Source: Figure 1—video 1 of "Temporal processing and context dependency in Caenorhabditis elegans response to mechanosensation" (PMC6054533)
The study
The authors deliver plate taps or time-varying light to many worms at once, and classify each animal's posture and movement automatically to ask how touch signals relate to behaviour.

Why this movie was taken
It shows the raw assay and the first tracking step. Young adult worms of strain AML67, which carry the red-light-gated channel Chrimson (with mCherry) in the six soft-touch neurons and were grown with the cofactor all-trans retinal, crawl on an unseeded agar plate. They are imaged in infrared at 14 frames per second; frames are median filtered, so worms look pale on black. Red light (625 nm) covers the field and varies as random noise between 0 and 50 µW/mm². Lines are centre-of-mass trajectories in arbitrary colours; the numbers appear to be track labels. Inset, top left: one worm cropped for analysis, apparently the one in the green box. Red dot and number, top right: light intensity. The printed clock runs from 07:10 to 08:10 (min:s). No scale bar.

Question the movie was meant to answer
How do the individual worms move and change posture while the light intensity fluctuates?

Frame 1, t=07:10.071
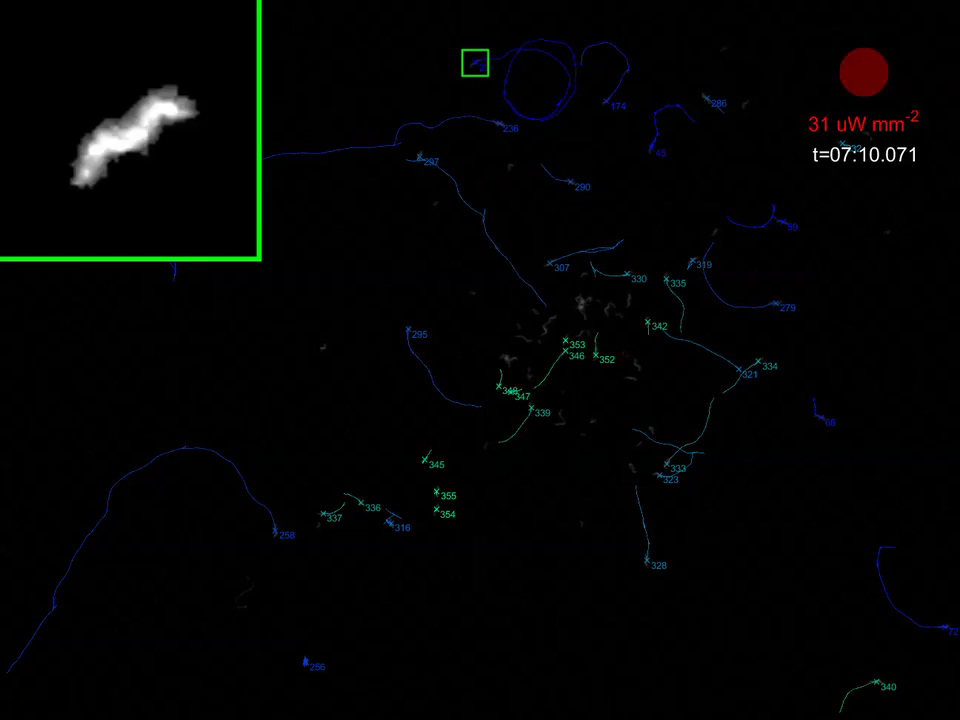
Each worm crawls by passing alternating dorsal and ventral muscle contractions along its body, so the bends push against the agar. From other work, the soft-touch neurons bias this rhythm through command interneurons: the anterior cells (ALM pair, AVM) promote reversal, the posterior PLM pair promotes forward acceleration, and PVM contributes little. Here, Chrimson in all six lets red light depolarise them without mechanical force. Because the light covers whole animals, it should drive the opposing head and tail pathways together, and the noise tests which intensity changes precede reversals, turns or speed changes.

The light is now at 31 µW/mm², moderately strong within its range, and the neurons have probably already been stimulated for minutes. The boxed worm holds a shallow S-shaped wave, a posture compatible with crawling, but one frame gives neither its direction nor which end is the head. The trails record past movement: several animals made long, smooth runs, the boxed worm's apparent trail includes near-circular loops, probably from a steady dorsal or ventral bias, and kinks elsewhere could mark reversals or turns. Many worms crowd near the centre, where trails are short or absent, probably because contacts interrupt tracking rather than because those animals are inactive.

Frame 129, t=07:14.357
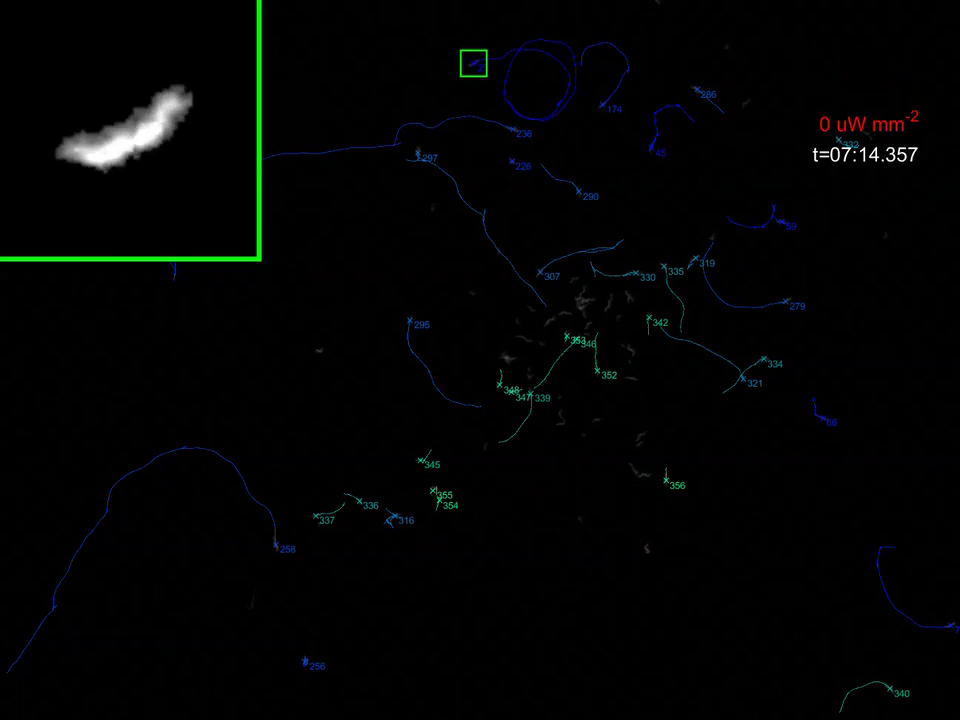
The boxed worm is bending without getting anywhere. Over about 4 s its shallow S opens into a broad arc as one end swings slowly sideways, while its position shifts by only about a tenth of a body length. Worms on agar usually complete one or more undulations in that time, so this animal is probably in a slow or paused state, with weak waves producing little thrust. Which end is the head remains unclear.

The light flickered, peaked near 48 µW/mm² at about 07:11.5, and was at zero at the end. Without light Chrimson should close quickly, removing its drive from the touch neurons, though effects on downstream circuits may outlast it.

Worm 328 does something different: from about 07:12 it backs roughly 0.7 body length along its own trail, a probable reversal, then bends sharply as its track ends, probably a turn. The reversal follows a bright peak, but 236, 258, 290 and 340 advanced by most of a body length under the same light, so shared light does not impose one behaviour. Neighbouring tracks 323 and 333 ended together as the two worms touched.

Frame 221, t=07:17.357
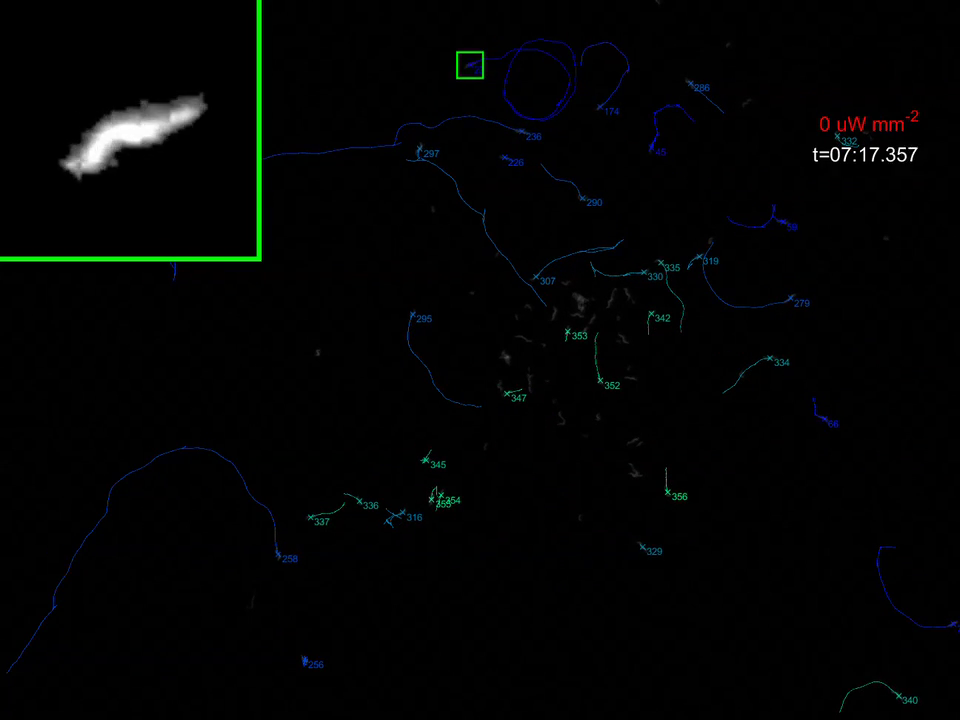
The boxed worm is now crawling slowly. A new bend forms at the end facing away from its old loops, deepens and spreads toward the middle, while the previous, opposite curve is pushed back and flattens at the other end. The body shifts roughly a quarter of its length toward the end where the bend began, as expected when the wave travels opposite to progress. If this is forward crawling, that end is the head, but a slow reversal isn't excluded. A slow rhythm, rather than a full stop, probably also explains the small displacement before this.

Light jumped to 47 µW/mm², fell, flickered between zero and about 33, then stayed at zero. The new bend grew through this flicker and persisted in the dark. That timing permits, but cannot establish, a touch-neuron effect, since the motor circuit generates such bends spontaneously.

The worm that had been 328 reappears as 329, crawling away at a steep angle to its old trail: its reversal and sharp bend ended in a new heading. Worms 258, 340 and 356 advanced about 0.7 body length, while 256 barely moved.

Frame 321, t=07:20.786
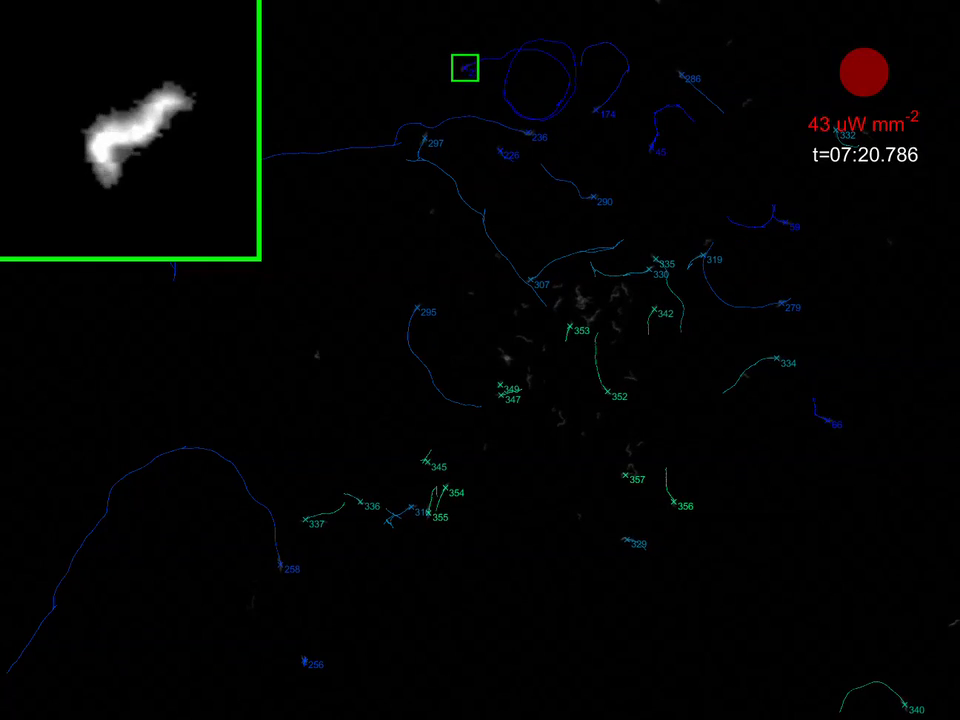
The boxed worm is still propelling itself away from its old loops, now with a clear travelling wave. The bend near its leading end at the start moves along the body to the trailing end, an opposite bend follows it, and the leading end then curls again in the original sense. That is roughly one undulation in 3.4 s, moving the animal about a third of its length. Sustained progress with the leading end initiating each bend strengthens the forward-crawling reading, so that end is probably the head. Its final sharp curl reorients the front of the body and may start a turn.

Light climbed from zero to 46 µW/mm², fell to zero and rebounded to 43, yet the wave never changed direction. Opposing anterior and posterior touch input may partly cancel, or stimulation may have been too weak or habituated. The curl began near peak light and deepened through darkness, so its cause remains open.

Worm 279 appears to back along its own trail, a probable reversal, while 258, 286 and 329 advance: responses remain individual.

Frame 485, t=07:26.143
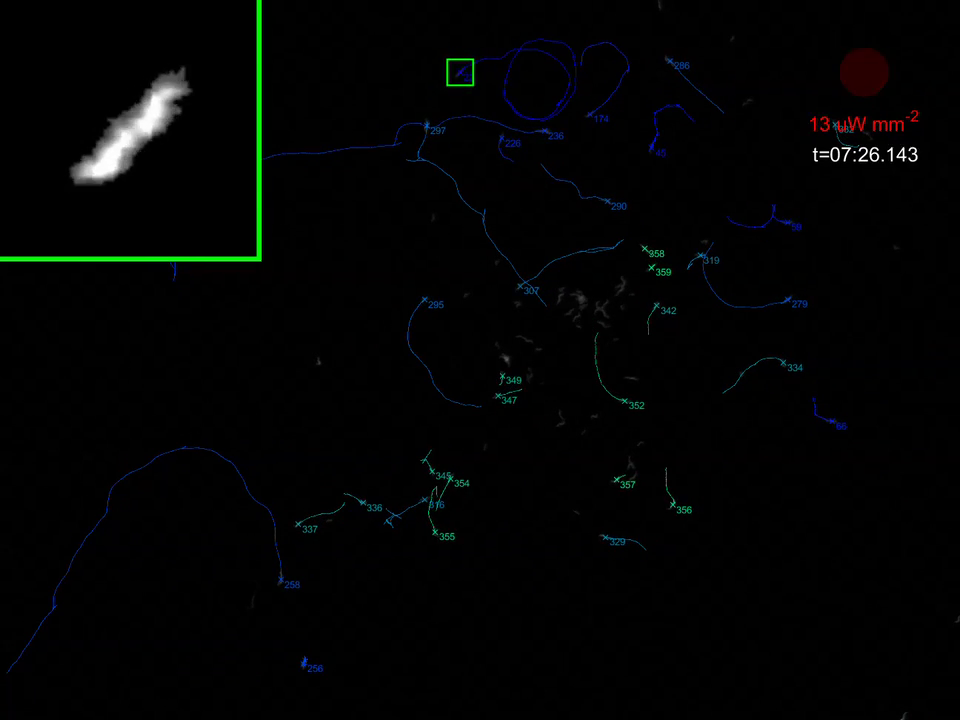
The boxed worm nearly stalls, then picks up forward crawling again, and its sharp front curl proves to be an ordinary head bend. Around 07:21 its speed falls to about 0.03 body lengths per second while the curl moves back only slowly. The presumed head then swings to the opposite side, and a bend in the original sense forms near 07:24 as speed climbs back to about 0.11. The animal gains a little under half a body length along a redirected heading, which amounts at most to gentle steering.

The stall coincided with about a second of light at 41–50 µW/mm², so a brief brake by touch-neuron drive is possible. Yet the worm was accelerating through a second bright spell at 42–50 near 07:22 and never reversed. In other work, lighting head and tail together raised reversals, and this strain seemed comparatively light-insensitive (PMC8827482), so weak drive or habituation explains the missing reversal better than cancelling inputs.

Worms 236, 258, 290, 329 and 352 kept advancing. Worm 279 moved outward again, so its probable reversal was brief. Tracks 335 and its neighbour ended together and 358 and 359 began nearby, probably the same two worms touching and separating.

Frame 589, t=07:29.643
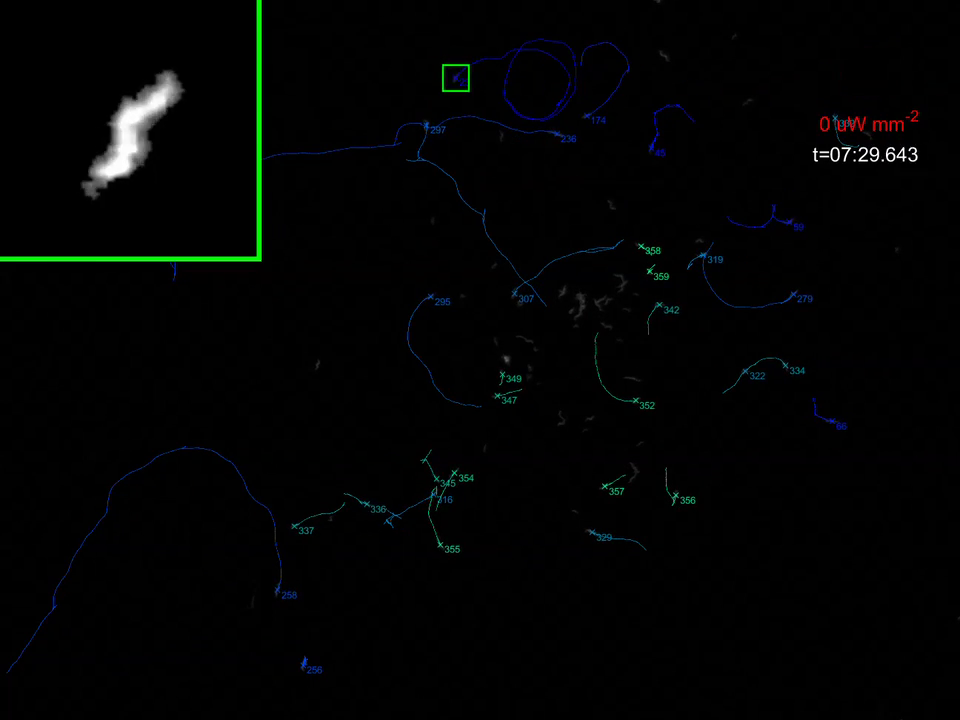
The boxed worm is still crawling forward, sustained by a regular head-to-tail wave. Its presumed head swings from one side to the other, the resulting bend moves back to mid-body, and an opposite bend forms behind the head tip. That is about one cycle in 3.5 s, and it moves the animal a little under half a body length, slightly faster than before. Body-wall muscle activity is probably still following the forward circuit, with no visible switch to the reversal pathway, even though the light reached 50 µW/mm² three times, with one plateau of about half a second, before falling to zero.

Worm 356 behaves differently, moving back along its path by about half a body length from about 07:27, probably a reversal. It begins around the first bright peaks, which permits an anterior touch-neuron contribution, but one event cannot separate this from spontaneous switching. Meanwhile 236, 329, 352, 355 and 357 advance.

Tracks 286 and 290 ended with no other worm touching: 286 then stays almost in place in a deep S, and 290 is bending sharply. So posture or pausing as well as contact may interrupt a track.

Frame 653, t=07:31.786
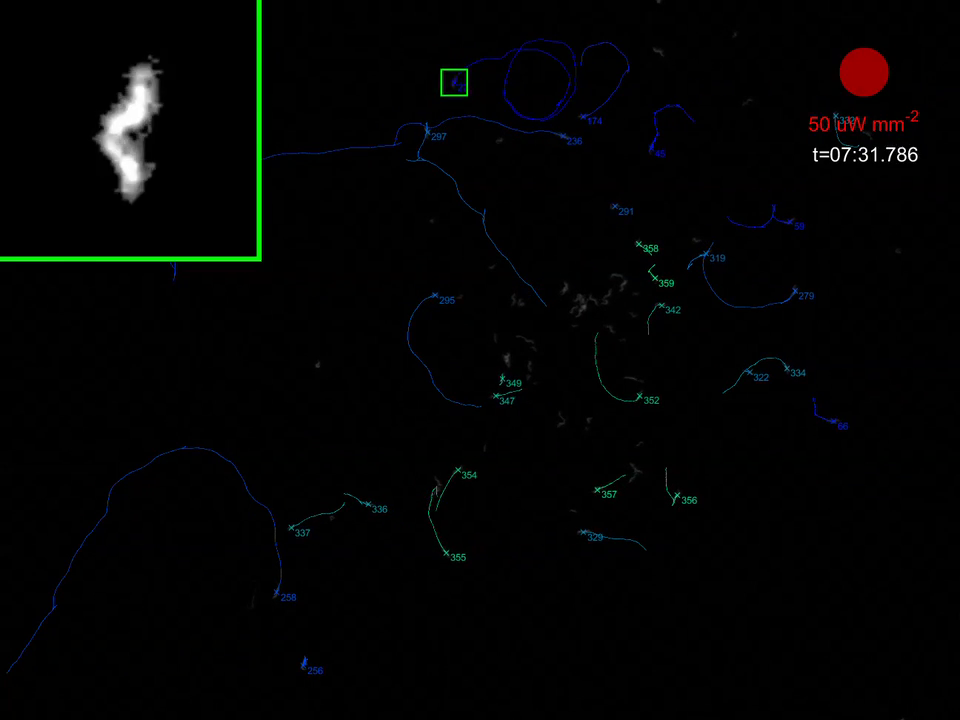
The boxed worm is still crawling forward, and its head now makes the next swing in the rhythm. The presumed head hooks to the opposite side, the hook deepens, and the bend then travels back to mid-body. By then it is a sharp kink, while the front straightens along a new heading. That is roughly half a cycle in 2.1 s and 0.3 body length of progress, among its faster spells so far. The deep bend steers the worm but does not break the head-to-tail wave.

Light rose from zero to 44 µW/mm², fell to zero, then jumped to 50. The hook began as light returned, but the ongoing rhythm predicts a bend then. Any response to the final jump would not yet be visible.

The worm that had been 290 folds into a tight U while untracked, probably a deep turn, and is picked up as 291 once it opens out. Worm 297 backs about 0.4 body length along its trail, a probable reversal, while 355 and 357 advance and 356 shows little further backing. So within one stimulus different worms reverse, turn or run. Neighbouring tracks 316 and 345 ended together, probably from contact.

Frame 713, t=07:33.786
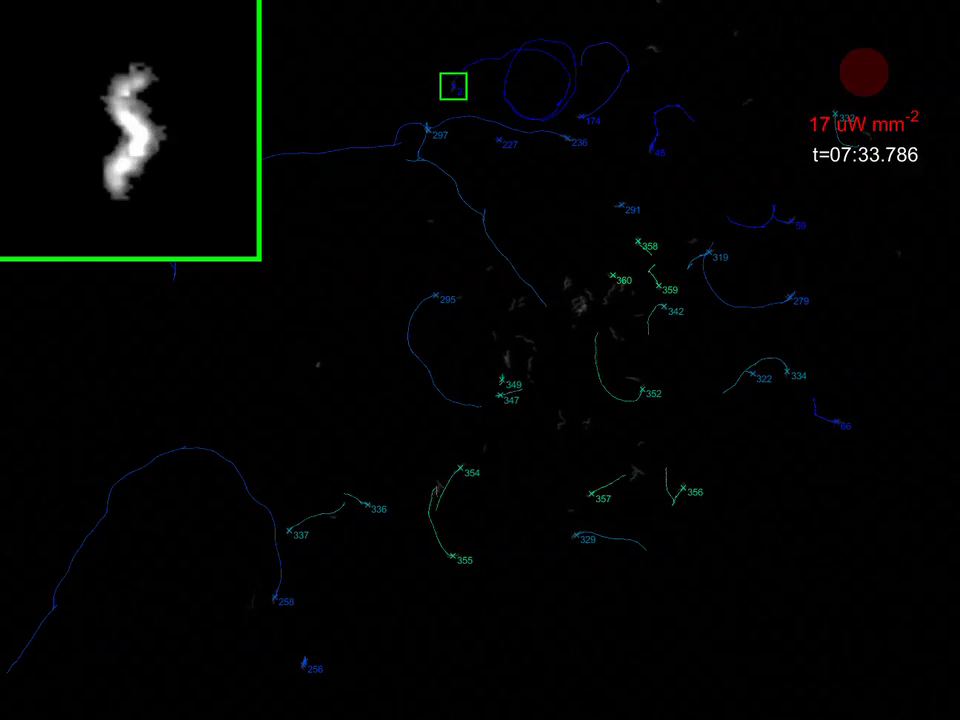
The boxed worm keeps crawling forward, and the deep bend noted earlier continues backward as part of the same locomotor wave. The mid-body kink travels into the rear third while an opposite bend forms behind the presumed head and takes over mid-body. The head then begins swinging back again. That is a little over half a cycle in 2.0 s, with roughly a quarter of a body length gained, so the rhythm is essentially unchanged.

The light stayed at 46–50 µW/mm² for nearly a second, then dropped to 12–17 with one brief rebound. Neither the strong light nor its removal visibly switched this worm into reversal, which again fits weak drive, habituation or opposing touch inputs, without distinguishing between them.

Worm 279 moved back along its trail by about half a body length, probably another reversal. Worm 356 leaves its old path on a diverging one at good speed; it may be reversing still or advancing after a reorientation. Meanwhile, 329, 355, 357 and 359 advance.

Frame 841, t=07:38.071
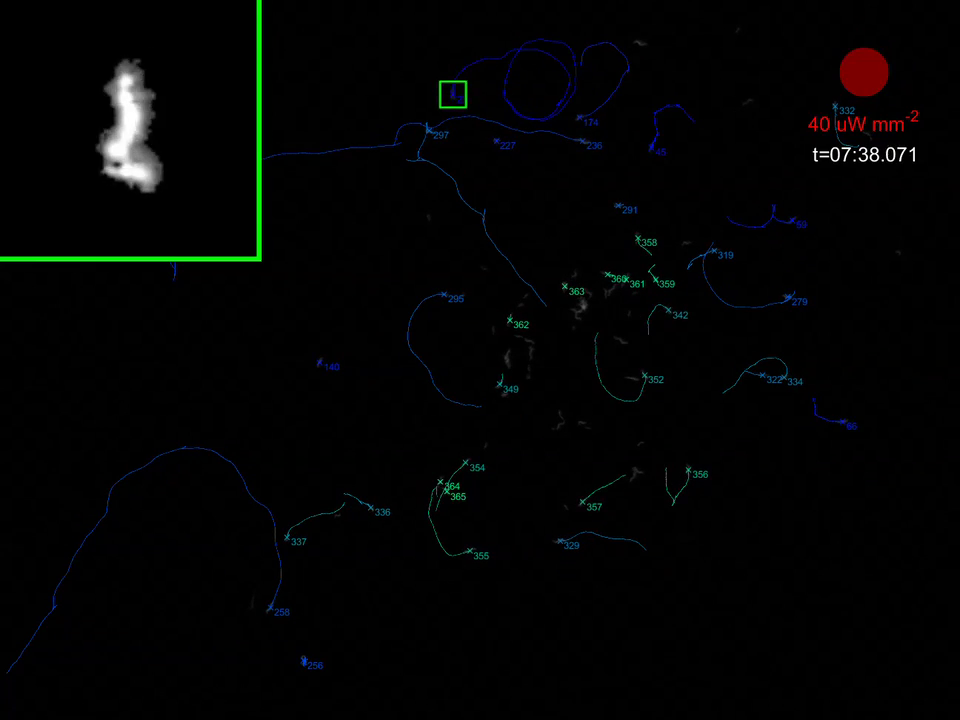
The boxed worm keeps crawling forward, but it slows briefly and its front end then bends unusually hard. Its speed falls from about 0.17 body lengths per second at 07:34 to 0.07 near 07:36.6, then returns to about 0.11 within a second. In all it gains half a body length. During the slow spell mid-body bends are weak; the head then hooks sideways, ending nearly at right angles to a straighter body. Strong head and neck bending could begin a turn, but the earlier sharp curl proved to be an ordinary head bend.

The light flickered between 3 and 50 µW/mm², with several brief 50 peaks both before and during the slowing. Touch-neuron drive could therefore contribute, but similar peaks earlier had no visible effect, so spontaneous variation remains plausible.

Worm 359 turns back along its own trail from about 07:34 and 291 begins to retrace its path, both probable reversals. Worms 236, 329, 352, 355 and 357 advanced, while 279 and 256 barely moved. Worm 356 gained over a body length on its new path; this sustained run favours forward crawling after reorientation over continued reversal.

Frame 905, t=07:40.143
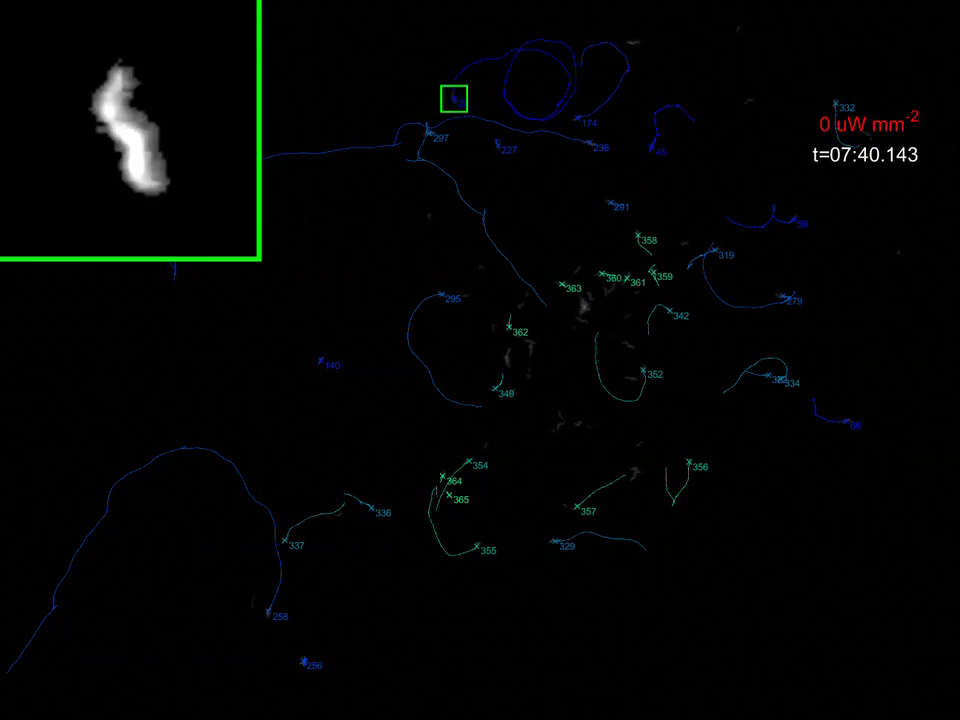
The boxed worm carries its hard front hook straight into the head-to-tail wave, so the hook fed forward crawling rather than a reversal or deep turn. The hook's bend passes back through mid-body into the rear half while the presumed head straightens along the direction of travel, then begins bending back toward the hooked side. The body gains about a quarter of its length in 2.1 s, a steady 0.12 body lengths per second. The previous slowing was therefore brief, and the forward circuit probably stayed in control.

The light touched 49 µW/mm², dropped to 11, hovered near 25, then declined to zero. The worm was already back at its earlier speed while the light was still bright, so its recovery did not wait for the drive to fall.

Worm 359 goes on backing along its trail by about half a body length, and 279 moves back by nearly as much on a slightly separate line. Worm 295 also starts to retrace its path. Meanwhile 236, 329, 355, 356 and 357 advanced, so falling light produced no common response. Worms 364 and 365 are moving apart.

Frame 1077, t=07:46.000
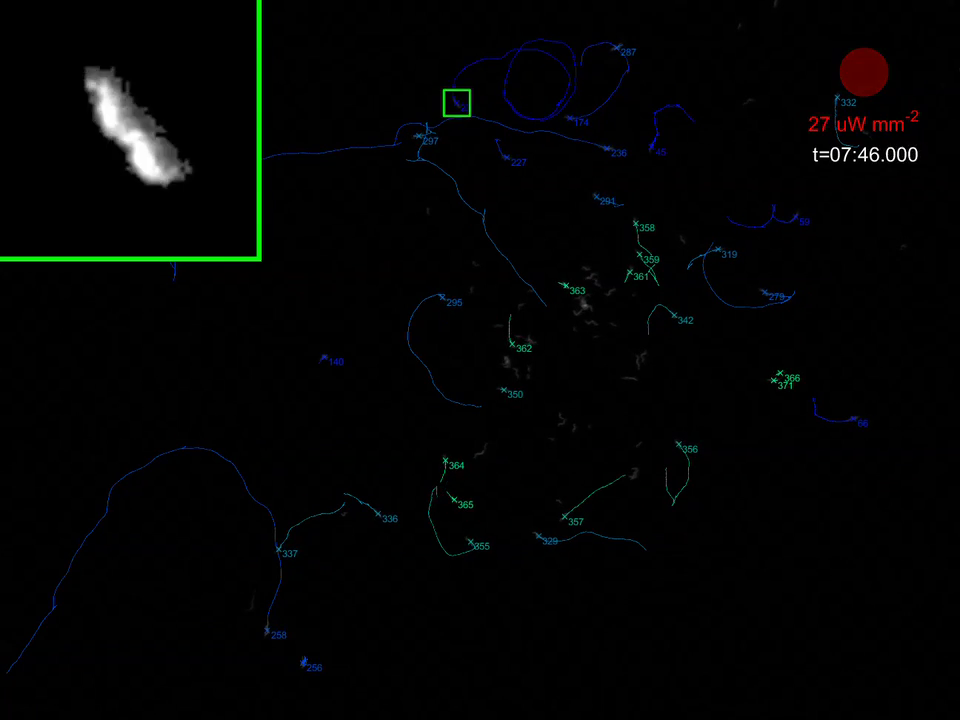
The boxed worm stops for about 2–3 s, its clearest pause so far, and then sets off forward again. Its speed eases from 0.13 to about 0.05 body lengths per second by 07:41, and is essentially zero from about 07:42.8 to 07:43.8. It then creeps until about 07:45. The head holds one bend throughout and the wave stops travelling, so the body keeps a nearly straight shape instead of cycling. From about 07:45.3 the head swings over and speed returns to 0.13. The net gain is only 0.3 body length, with no reversal. In other work the RIS neuron can halt the motor rhythm while muscle tone holds the posture (PMC6736843); whether it acts here is a guess.

The light was zero until 07:42, flickered weakly, then sat at 50 µW/mm² from about 07:43.7 to 07:45.7, the longest bright spell so far. The worm had already stopped before that plateau and restarted during it, so the plateau neither started the pause nor held it.

Other worms kept going: 236, 258, 329, 356 and 357 advanced about a body length. Worm 279 moved over a body length along a line splitting from its trail, and 355 retreated slightly. Track 334 and its neighbour ended close together, and 366 and 371 then began in their place.

